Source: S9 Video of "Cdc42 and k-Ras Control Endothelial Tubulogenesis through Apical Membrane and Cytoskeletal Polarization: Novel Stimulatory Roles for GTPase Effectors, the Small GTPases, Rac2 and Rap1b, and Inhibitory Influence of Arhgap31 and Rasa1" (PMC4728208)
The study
The authors suspend human umbilical vein endothelial cells (HUVECs) as single cells in 3D collagen type I gels, in serum-free medium with defined growth factors (SCF, IL-3, SDF-1α, FGF-2, with insulin also part of the factor set). They use siRNA to lower small GTPases, their regulators or their effectors, alone or in pairs, and test what each does in the assembly of cells into tubes with lumens.

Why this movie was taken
It is one of a set of real-time movies comparing control siRNA with single and combined knockdowns. Here the cells were treated with two siRNAs together, against Cdc42 and Rac2. It is a single panel of greyscale transmitted light microscopy (20X objective, inverted microscope), with no fluorescent marker. The gel is three-dimensional, so many cells lie out of focus. The recording covers 72 h and is played at 7.7 frames/s; no clock or scale bar is visible in the two frames seen, and the frame interval is not stated.

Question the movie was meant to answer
How do endothelial cells with both Cdc42 and Rac2 siRNA behave in 3D collagen over 72 h, in their movement, their contacts with each other and any structures they form?

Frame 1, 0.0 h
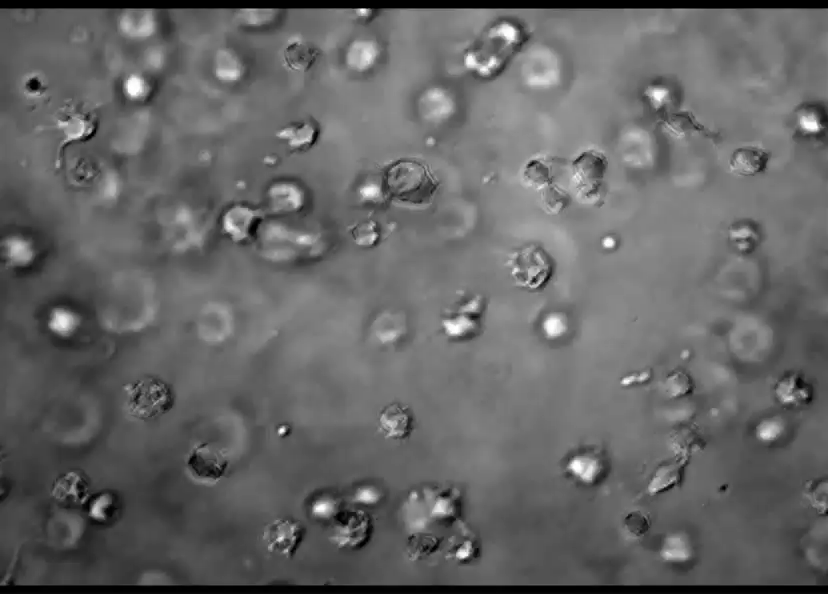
Human endothelial cells have been scattered singly through a collagen I gel, where they must build tubes from scratch. In this kind of assay, cells grip collagen through α2β1 integrin, extend actin-driven processes, and cut tunnels through the matrix with the membrane protease MT1-MMP. They meet neighbours and open lumens by fusing pinocytic vacuoles at a polarised inner surface, while the added growth factors support survival and morphogenesis. Cdc42 helps coordinate this work through Pak kinases and the Par polarity proteins. Rac2, best known from blood cells, is a related GTPase that can drive actin remodelling. Lowering both asks whether the cells can still invade, connect and hollow out, or whether other GTPases compensate.

At the start the cells are mostly round and separate, as expected soon after embedding, with many above or below the focal plane. Several have rough, knobbly surfaces, probably blebs or short protrusions probing the collagen. A few are further along: one sends a curved process toward a neighbour, and another is spindle-shaped. Some sit in pairs or small groups, perhaps simply from seeding. One larger cell has a clear, rounded interior that could be an early vacuole, but no multicellular tube is visible. Without a control panel, none of this can yet be attributed to the knockdown.

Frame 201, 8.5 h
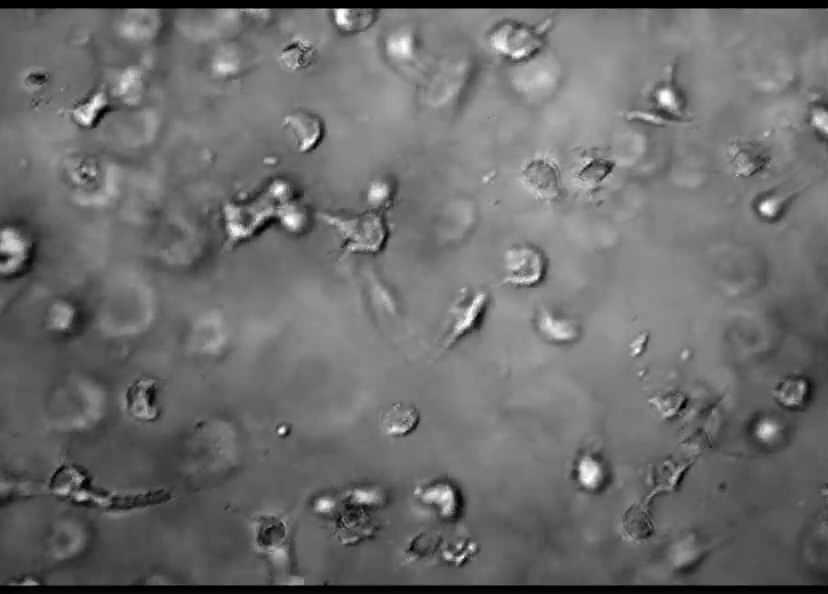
The endothelial cells have begun to invade and find one another, so the double knockdown has not abolished protrusion or motility. Three neighbours draw together over the first 4 to 6 h and then pull into a compact cluster with concave edges, which suggests actomyosin tension across adhesions. Near the lower left, a rounded cell sends out processes after about 4 h, elongates toward a neighbour and by 7 h forms a chain with it. Residual protein, or related GTPases such as Rac1, could be driving this.

Contact is not always kept. The cell with the curved process stretches out as a spindle against its neighbour, then lets go and rounds up away from it by 8.5 h. Many other cells remain round.

The possible early vacuole noted at the start did not last: that cell lost its clear interior by 2.8 h and turned ragged. No stable lumen is visible, but it is still early for one, so this says little yet about the knockdown.

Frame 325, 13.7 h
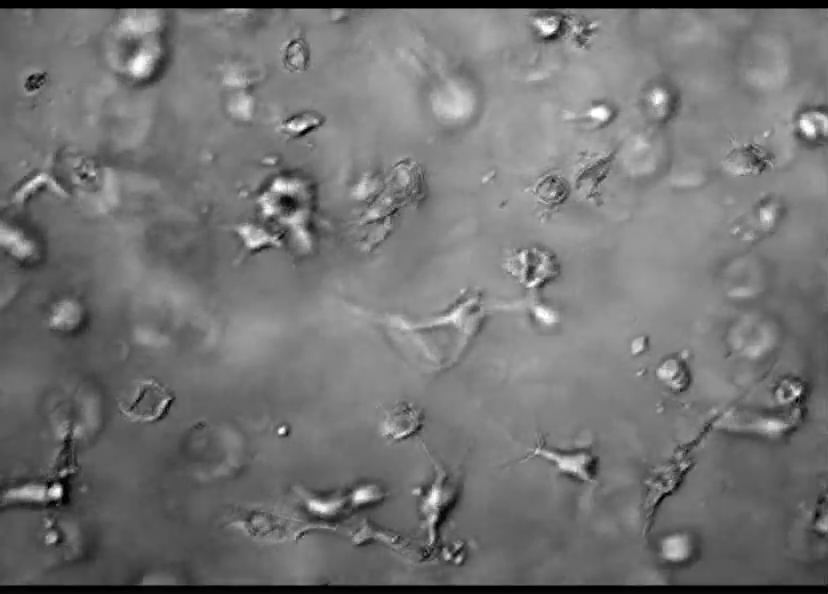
The endothelial cells are now clearly motile and linking up, but their contacts turn over within hours and no convincing lumen has opened. In the centre, a spindle cell joins a round neighbour by about 10 h and stretches into one long strand. It releases that neighbour around 12 h while a thin process links it to another cell, and by 13.7 h it has spread into an arc with a sheet-like web between its arms. Such sheets usually need Rac-driven, Arp2/3-branched actin, so Rac1 probably remains active.

Near the upper left, a cell rounds up at 9.3 h, then elongates and migrates, bending beside a ragged cell. The lower chain lasts from about 9 h, whereas the lower-right group extends a long branch and then withdraws it. The lower-left chain has lost its long arm.

The compact cluster rearranges around a dark centre by 13.7 h. This could be an early lumen or simply a gap between cells; persistence will decide. Several ragged cells barely move.

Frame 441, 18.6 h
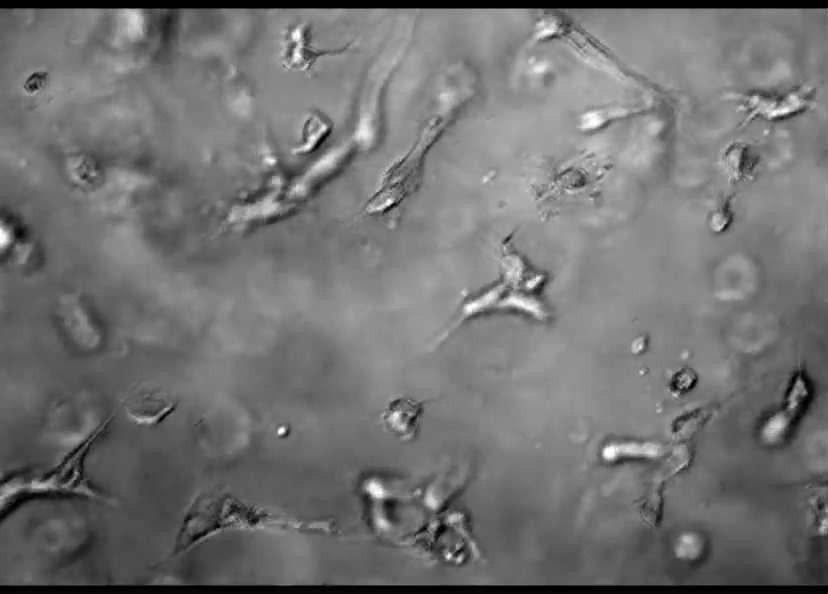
The endothelial cells are shifting from compact clumps to elongated, multicellular cords, so the double knockdown still permits cooperative invasion. The compact cluster loses its dark centre by 14.5 to 15.3 h, so that was probably a gap rather than a lumen. It opens into a star at 16.1 h and aligns, while a deeper, out-of-focus strand with a rounded end stands beside it from about 15 h. A process from the cluster reaches that end at about 17.1 h, and by 18.6 h the two form one continuous cord. This main cord is therefore built by joining two groups, probably as cells pull on shared collagen, rather than by one clump stretching alone. Its parallel edges do not prove that it is hollow.

Beside it, a ragged cell stretches toward a rounded neighbour by 16.1 h and keeps its elongated form, so ragged cells are not all inactive. Near the top right, another strand lengthens to meet a second cell by about 17.8 h.

The central cell withdraws its web by 15.3 h, but keeps its ragged partner and forms a three-armed group. The lower-left strand touches a flattened cell at 16.7 to 17.2 h, then loses it. The lower chain bunches around a space, again possibly just a gap. Several cells remain isolated.

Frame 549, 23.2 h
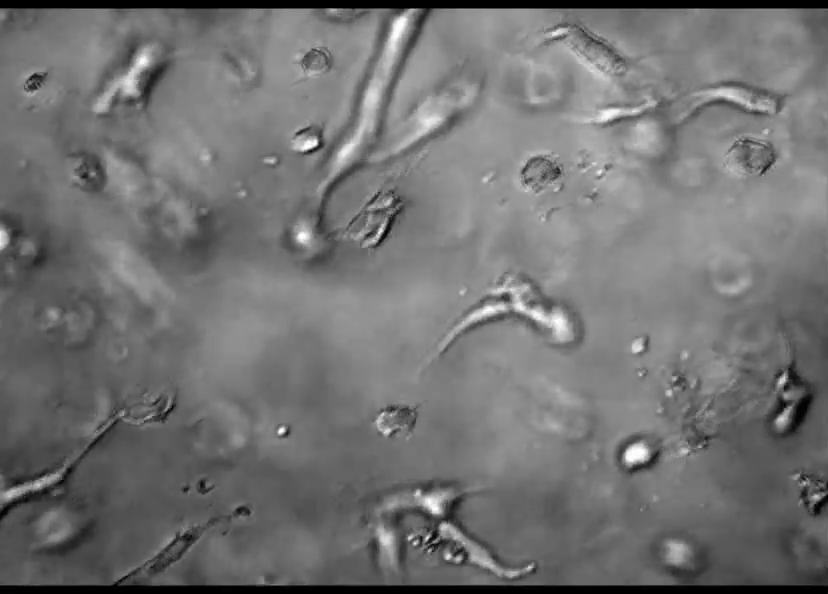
The endothelial cells are sorting into a few persistent cords and many unstable contacts. The main cord survives and smooths, but its leading end is restless: it bunches at 20.1 h, turns by 21.6 h, and thins to a curved neck behind a rounded cell. The neck probably reflects tension between a moving tip cell and the cord. Its elongated neighbour releases the ragged cell around 21.6 h and appears to join the cord as a side branch by 23.2 h, although overlap in depth is possible. A hollow interior remains unproven.

The lower-left strand touches the flattened cell again by about 18.8 h and this time keeps hold. Near the top right, a ragged cell smooths, elongates and reaches a neighbouring strand. The central group contracts, then re-extends as an arc.

Elsewhere contacts fail: the lower chain separates by 20.1 h, and the lower-right group sends out another long branch near 22 h but breaks up by 23.2 h. Two right-hand cells round up, one beside fragments that may signal injury. The lower group's space now opens outward, favouring a gap over a lumen.

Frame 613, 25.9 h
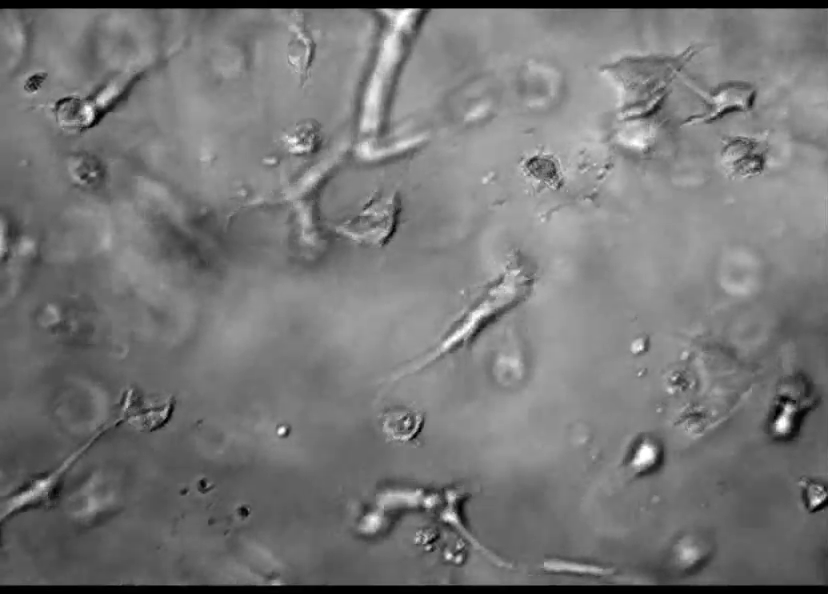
The main cord is now branching, so cells with both siRNAs can still remodel a multicellular structure. The curved neck thickens from about 24 h, and at 25.0 h a ragged protrusion bursts from its side. By 25.4 h this has become a tapered arm with a fine tip, while the older tip persists as a second arm. Such speed suggests residual Rac or Cdc42 activity, or related GTPases, driving actin at the neck. The side branch keeps its junction as the cord bends, which favours true attachment over overlap in depth. The ragged cell briefly reaches back to it, then withdraws by 25.9 h.

Elsewhere shape still cycles: the central arc contracts, then straightens into a tapered spindle. Near the top right, the strand breaks, and its ragged partner rounds and respreads as a spiky sheet, with a thin process bridging the gap. The lower group extends a long arm whose far end thickens as the link behind it thins; the link parts at about 25.9 h, leaving a separate rod, probably a cell moving off. The lower-left contact holds.

The upper-left cell gains a clear, rounded end, possibly a vacuole, but no lumen is proven.

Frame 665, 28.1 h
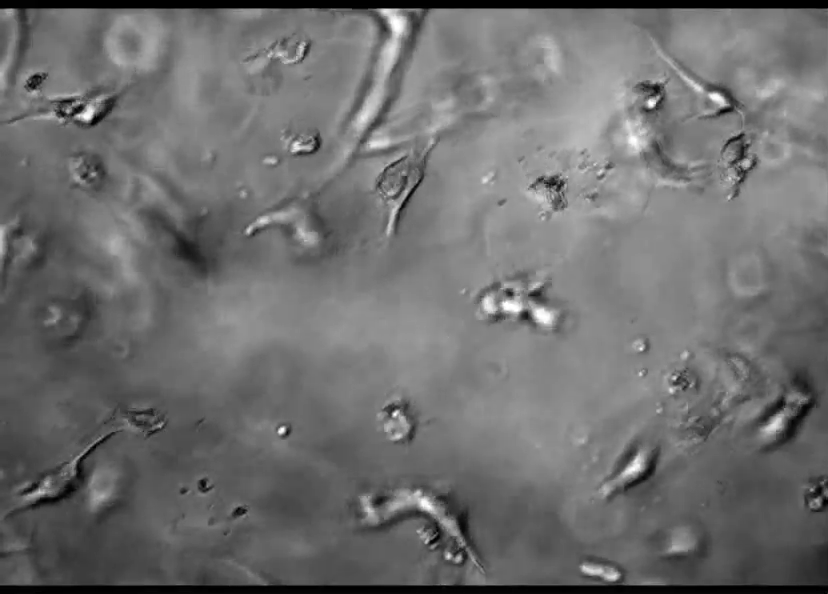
The main cord has lost its leading end, which corrects the last note: the apparent branching was mostly a two-armed tip cell (or small group), not a stable fork. Its neck holds until 27.0 h, then parts by 27.3 h, leaving a bent, separate body and a blunt cord. By 28.1 h the cord tapers back toward it. Traction from the tip probably outpaced cell-cell adhesion, though no control shows whether the knockdown weakened it. The ragged neighbour becomes a spindle and touches the side branch again.

The central spindle joins the out-of-focus cell below it by about 26.6 h and forms a three-armed group. Its long tail then retracts abruptly between 27.7 and 28.1 h, probably through adhesion release and actomyosin contraction.

Near the top right, the spiky sheet collapses and its bridge is lost, while a right-hand rounded cell elongates, so rounding is reversible. The upper-left cell loses its clear end, arguing against a lasting vacuole. The lower-left contact holds.

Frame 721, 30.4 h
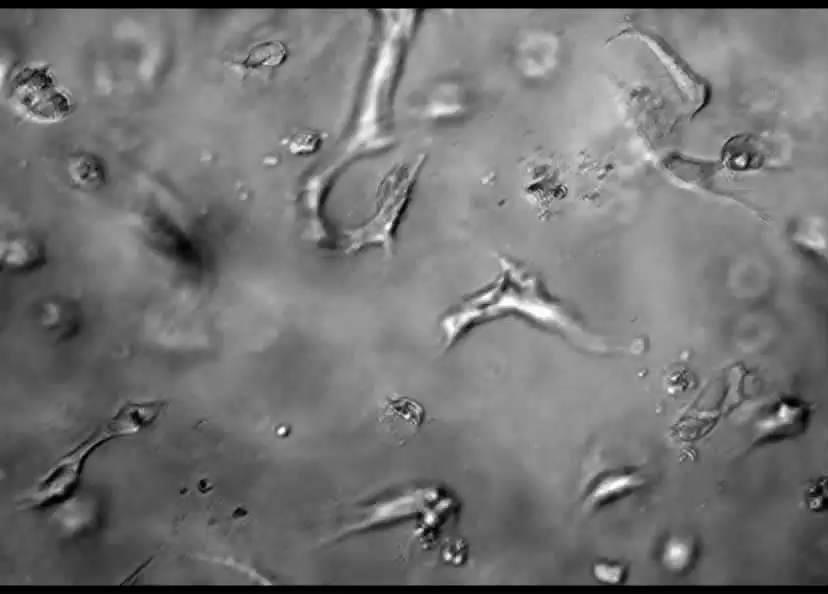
The main cord has regained its tip and is being extended by recruiting a neighbour, so the break in the last note was brief (or a thin link stayed out of focus). A fine bridge spans the gap by 28.4 h, and by 28.9 h the tip body is drawn into line as a thick arm. Meanwhile the neighbouring spindle swings its lower processes toward this tip, loses its upper contact by about 30.0 h, and joins the arm by 30.4 h. The resulting hook surrounds open matrix; it is a bend in the cord, not a lumen. Such targeted probing could follow collagen strain or secreted cues. The side branch shrinks to a stub, leaving its outer cell separate.

The central group stays compact until 28.9 h, then re-extends as three arms with a long tail, showing its contraction was reversible. Near the top right, a spread cell now webs across to a round cell with a clear interior, possibly a vacuole. The upper-left cell rounds up beside its small partner. The lower-left contact still holds.

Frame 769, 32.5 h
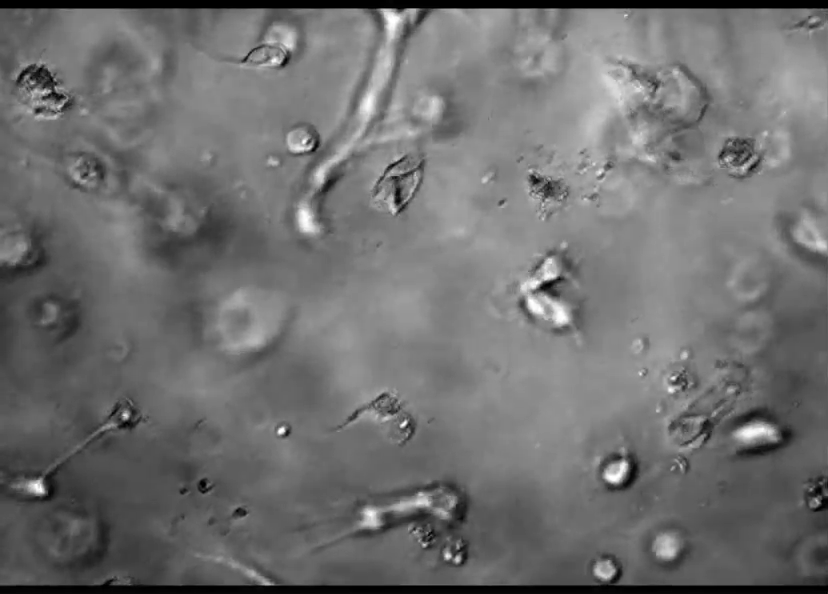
The endothelial cells are losing recent partners while the main cord persists, so forming contacts seems less limiting here than keeping them. The spindle recruited at 30.4 h proved only a transient partner: its link to the cord tip thins to a narrow process, holds until about 32.1 h, then lets go, leaving an angular, separate cell. The tip stays with the cord as a blunt end. The side branch, called a stub last time, reaches its outer cell again by 30.8 h and stays attached as a thin link while that cell rounds up.

The central group holds three arms until 31.4 h, then collapses within about 20 minutes into a spiky clump. This second contraction probably reflects actomyosin pulling in arms whose collagen adhesions fail.

Near the top right, the long process retracts and the group turns ragged; its round partner loses its clear interior, weakening the vacuole reading. The upper-left cell extends, then withdraws, a process. The lower-left contact survives only as a taut thread. No lumen is proven.

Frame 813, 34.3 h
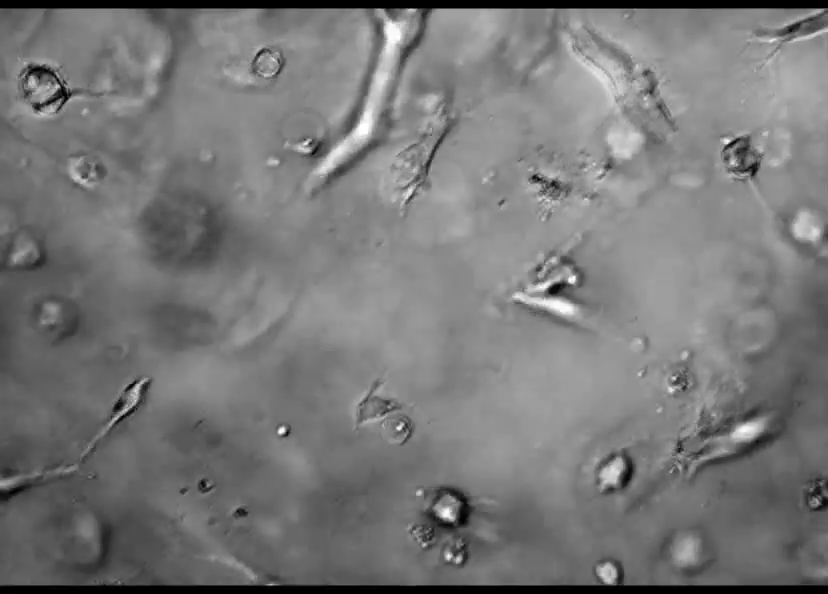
The main cord survives but shortens and re-aims its tip, while nearby cells keep swapping partners. Its end swings sideways by 33.2 h, then swings back and draws in, leaving a tapered point by 34.3 h; actin protrusion and actomyosin retraction are probably alternating there. The side link fades as the cell released at 32.1 h sends a long process past the outer cell by 33.1 h and spreads beside it. This may be a partner exchange, though overlap in depth is possible.

The lower-left contact was not failing, as the taut thread had suggested: both cells elongate and it thickens into a bent chain. At the right, a ragged round cell gains a thin bridge to a neighbour by 33.7 h. The top-right group narrows into a spindle, whereas the lower strand shortens and rounds up by 34.3 h. The central clump re-extends an arm.

A round cell beside the cord becomes a swollen, pale ghost between 33.0 and 33.2 h. So abrupt a loss of contrast suggests lysis, although no death marker confirms it. No lumen is proven.

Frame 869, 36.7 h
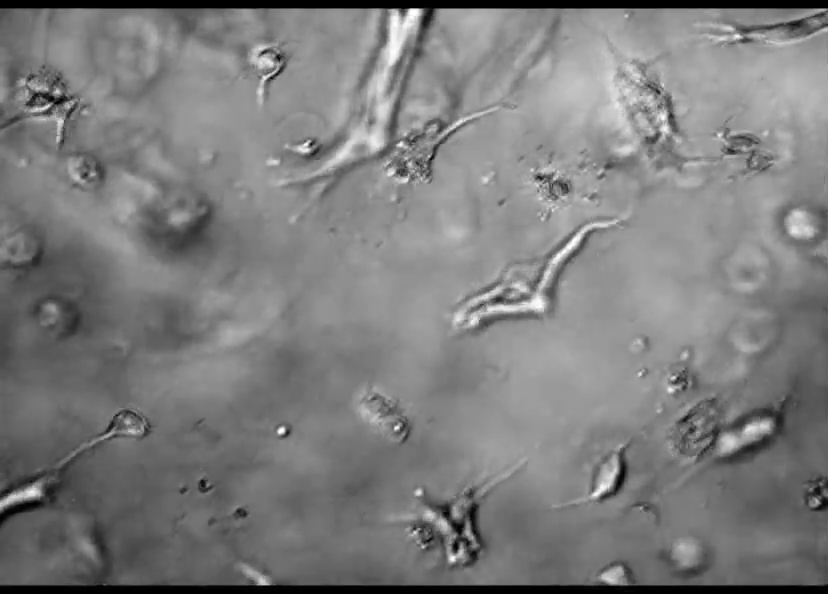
The endothelial cells enter a burst of protrusion, including several that had been round for hours, so rounding here is often a pause rather than lasting failure. The central clump re-polarises: its upper arm lengthens and forks by 35.9 h, several parallel processes push out opposite by 36.3 h, and the old lower arm withdraws. Within 20 to 25 minutes these resolve into one smooth, bent strand, probably as actomyosin tension selects the best-anchored processes. The space between its arms may be only a gap.

The main cord's tapered tip lengthens by 35.5 h, then divides into two fine arms, and its stem looks broader, though focus could contribute. The ragged neighbour touches its bend by 36.3 h while extending a long process away.

In the bottom cluster, a round cell becomes multi-armed, and another to its right becomes a spindle. The right-hand ragged cell trades its thin bridge for a link to the top-right group. The lower-left chain holds, but its end cell contracts. No lumen is proven.

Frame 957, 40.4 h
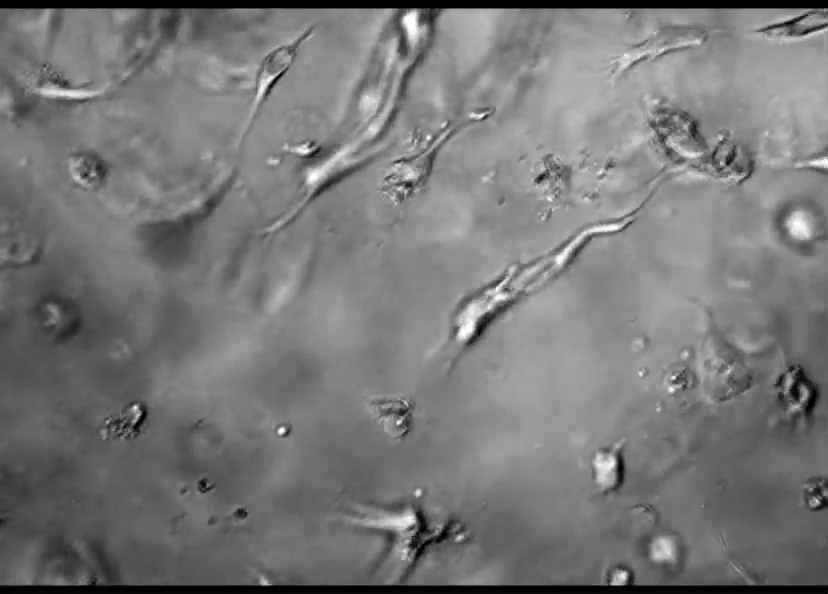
The central group now makes a long-range connection, while the most durable contact in the field is lost. Its bend straightens by 37.3 h and the space between its arms closes, confirming a gap rather than a lumen. From 38.5 h a thin process grows from its upper end and appears to reach the top-right group by about 39.8 h. A competing side arm, clear at 39.2 to 39.8 h, is then largely absorbed, probably because the anchored process bears more tension.

The lower-left chain breaks by 37.3 h: its end cell becomes a ragged clump and its partner withdraws out of view, so even contacts lasting some 18 h can fail.

The main cord resolves its two arms into one tapered tip by 38.5 h and parts from its ragged neighbour. The upper-left ragged cell smooths into an arc, and a nearby round cell becomes a spindle whose tail reaches an out-of-focus strand by 40.4 h. Two lower-right spindles round up. No lumen is proven.

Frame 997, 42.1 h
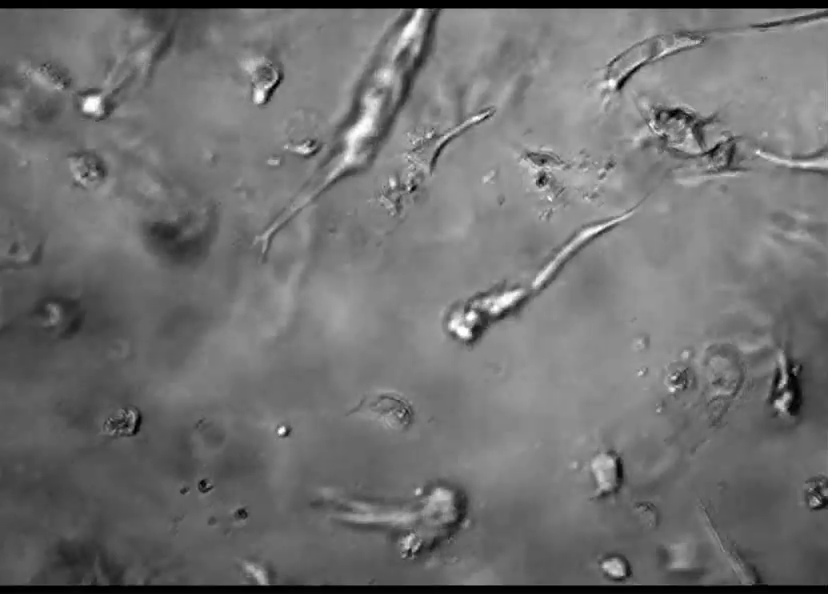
The endothelial cells again pull long processes in, yet the main cord extends and a new junction forms, so adhesion is failing selectively. The central group puts out a broad side arm from 40.7 to 41.2 h, then loses it by 41.5 h; its lower end also retracts and bunches into a clump by 42.1 h. Actomyosin probably draws in whatever is poorly anchored. Its long process toward the top-right group remains, but the far end is now barely visible, so that contact may be failing.

The main cord straightens and broadens while its tapered tip forks finely, and a brief side bulge is absorbed. Its broad, bright middle does not establish a hollow. Near the top right, two strands meet end to end by about 40.9 h and stay joined.

The upper-left spindle loses its newly made contact between 41.5 and 41.8 h and rounds up within about half an hour. The cord's ragged neighbour separates into a smooth spindle and granular remains, so some "raggedness" was probably debris or a dying partner. No lumen is proven.

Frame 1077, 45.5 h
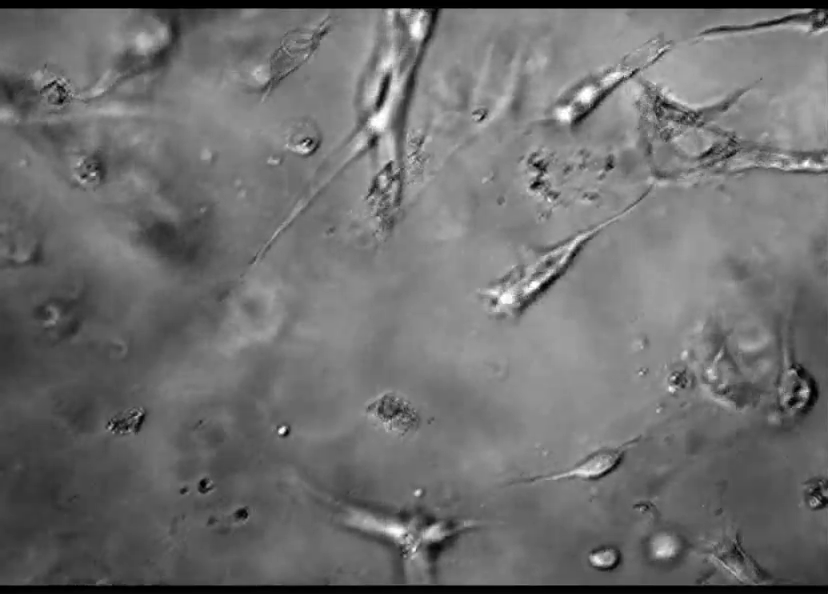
The main cord gains a second arm as its ragged neighbour joins it. That neighbour's smooth spindle draws back into the granular body between 42.6 and 43.2 h, leaving a small remnant; the body then elongates and by 44.3 to 44.9 h meets a new process from the cord's neck. The granular material therefore included a living cell, which corrects my last note. A dark slit in the stem by 45.5 h may be a gap between strands or an early lumen.

The central group streamlines to a point by 43.2 h, loses that end by 44.3 h, then lengthens again. Its long process reaches the top-right group clearly again from about 42.6 h, so that contact was either re-made or had only slipped out of focus. The latter group spreads from a clump into a webbed, multi-armed sheet joined to the right-hand strand, probably through Arp2/3-driven actin. The strand above it shows clear, rounded interiors around 43.8 to 44.9 h, perhaps vacuoles.

Several rounded cells also become spindles, and the bottom cluster becomes three-armed. No lumen is proven.

